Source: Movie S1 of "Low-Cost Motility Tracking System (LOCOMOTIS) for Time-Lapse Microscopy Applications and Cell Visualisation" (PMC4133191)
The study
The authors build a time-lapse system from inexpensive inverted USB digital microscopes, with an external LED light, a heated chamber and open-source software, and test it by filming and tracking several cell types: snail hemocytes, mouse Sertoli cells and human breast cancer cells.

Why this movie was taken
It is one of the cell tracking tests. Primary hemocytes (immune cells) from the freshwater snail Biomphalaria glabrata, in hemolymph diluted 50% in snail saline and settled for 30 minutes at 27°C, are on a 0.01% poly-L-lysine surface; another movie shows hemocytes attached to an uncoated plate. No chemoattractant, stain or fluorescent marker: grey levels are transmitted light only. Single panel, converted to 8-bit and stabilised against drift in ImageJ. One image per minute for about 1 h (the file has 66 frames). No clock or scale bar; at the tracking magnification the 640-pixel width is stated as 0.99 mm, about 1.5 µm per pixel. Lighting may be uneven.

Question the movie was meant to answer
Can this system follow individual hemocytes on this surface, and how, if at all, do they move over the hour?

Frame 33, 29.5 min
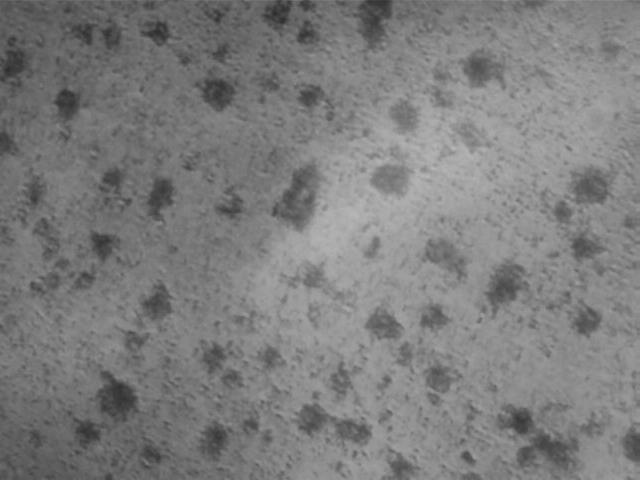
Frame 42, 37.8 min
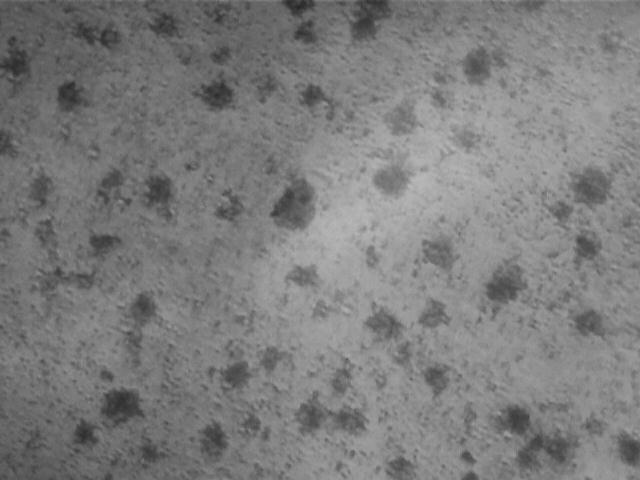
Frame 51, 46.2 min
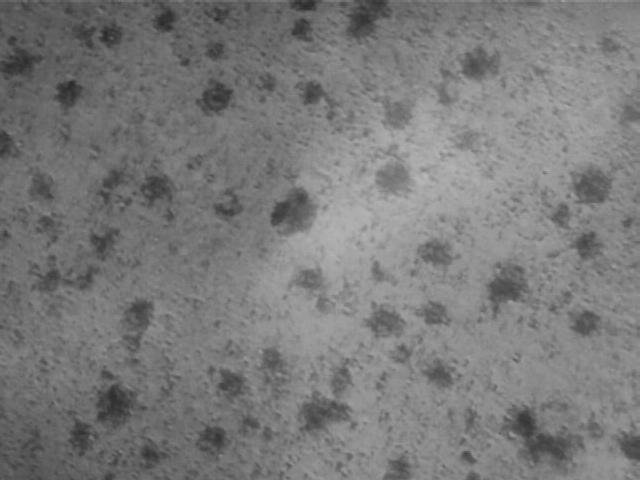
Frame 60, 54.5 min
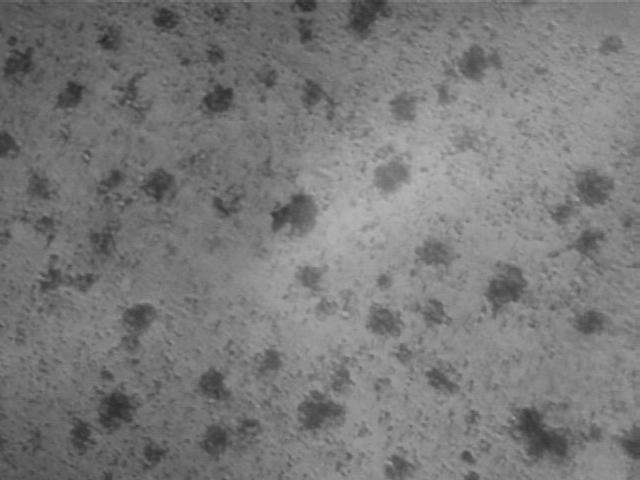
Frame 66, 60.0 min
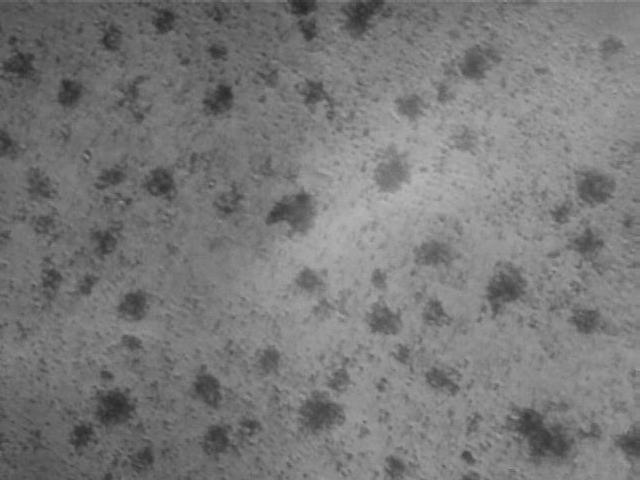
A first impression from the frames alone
One hemocyte is removed and a ragged body appears over 100 µm away within one frame, along a narrow track of shifted specks. Seen: at the upper left, one member of a side-by-side pair of small bodies is gone after about 49 min, while its partner a few tens of µm away stays put. A ragged body appears on surface that was bare, and specks shift only along a narrow, broken track. Established: crawling hemocytes move a few µm/min, so crawling cannot explain this. Bulk flow or a stage jolt would move more than one line. Inference: something small and local passed through. It could be a thread of flow, a bubble, a motile contaminant such as a ciliate gliding on the surface, or recoil of an invisible strand linking cells and specks. The background explains none of these.

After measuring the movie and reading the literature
Snail blood cells shifted suddenly along a line
Once in an hour-long film of snail immune cells, within a single one-minute step, a cell vanished, a ragged clump appeared about 120 micrometres away and the specks along a band over half a millimetre long were lastingly rearranged, but what did it was not seen.

What caused this event cannot be tested with this film: one frame a minute, no stain, no tracer. The event itself holds up, once in 61 mapped steps of one movie, with a second, less line-like jump at 28->29.

Hemocytes here usually move about 1 px (1.5 um) per frame. Between frames 54 and 55 a small body at the upper left was gone while its partner stayed, and a ragged body appeared about 123 um away on surface that had been bare; it remained to the end. In the same step the surface texture changed along a band about 550 um long; the longest such cluster at any other step was 215 px against 354 px. With cells masked out, 9555 px of bare surface were disturbed, against at most 4988 at the other steps tested. On frames not used to choose the area, texture was stable before (0.75) and after (0.73), uncorrelated across the event (0.10), and unchanged elsewhere (0.75). Registration and the other cells' steps were ordinary.

Several measurements limit the claim. Low correlation across the step is not special by itself, as ordinary steps reach it in small patches. The specks were scrambled rather than shifted together. Clearing was partial and mostly reversed. The ragged body is about twice as dark as the lost cell and may not be that cell. A search for a strand along the band before the event found none, though it would have missed a faint one.

At 28->29 two bodies left their places and a merged clump appeared beside them; farther left another body shifted to join a neighbour. Gathering of this kind suggests a strand or film being pulled, which I prefer only slightly (35%). Local flow or a bubble (30%) is close: the two events lie 26 frames apart and the published incubator trace cycles roughly every 22-27 min, but two events from a different run than the trace prove nothing. A swimming contaminant (28%) would usually be missed at this frame rate.

The paper gives mean speeds and shows this field, without mentioning the event in the parts read. Gastropod hemocytes can cast tethering fibres against worm larvae, and B. glabrata hemocytes clump. Movie S4 is too restless for the same measure, so repetition in another hemocyte culture is untested. Imaging at 1 s with tracer beads, temperature logging and a matrix or DNA stain would separate the three causes.

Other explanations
1. Local flow, a bubble or a drifting fibre, about 30%. For: simplest, and weakly held items could move past firmly held ones; the two events are 26 frames apart and the incubator's published temperature trace cycles by about 0.3 C with a period I read as about 22-27 min. Two events and a trace from a different run: a lead only. Against: mixed senses, no bubble edge or fibre seen.
2. A motile contaminant crossing between exposures, about 28%. For: narrow lane, scrambled specks, mixed directions. Against: none seen in the frames viewed (a fast swimmer would usually be missed at 1 frame/min); hemolymph described as sterile.
3. Coincidence (one cell lifts off, another lands), about 5%. Against: does not explain the band changing in the same step.
4. Stabilisation, compression or missing time, about 2%. Against: registration and cell steps elsewhere ordinary.
Crawling does not explain the 123 um: paper mean 2.21 um/min, highest per-cell mean about 4 um/min in its box plot.

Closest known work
Nearest opened: PMC5282800 (passages read). Same: gastropod hemocytes can cast fibres that tie cells together and anchor objects. Different: slugs and land snails provoked by lungworm larvae; no sudden line-like displacement in the passages read. What is left as new is only the description of the event; a fibre is not shown here.
PMC9493456 (passages read): same LOCOMOTIS assay and species, says hemocytes clump readily; no such event in the passages read.
PMC4133191, the source paper (opened): does not mention it in the parts read.
Not opened, search abstracts only: PMC5668372 (platelets contracting fibrin clots); PMC6664677 (ciliates on freshwater gastropods).

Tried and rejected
Drift, jolt or time gap. Uniform flow or a translated sheet: no shared shift. Visible strand: not found, sensitivity about 5 grey levels. Permanent clearing: largely recovered. Held-out correlation as sole proof: dropped, since ordinary steps give similar values; extent with cells masked kept. Four concordant patches near (72-88,44) giving +25,+8 px were set aside as probable matches of the lost cell to its partner. Appearance/vanishing detector: 111 hits in this movie, mostly not specific, so not used as a rate.

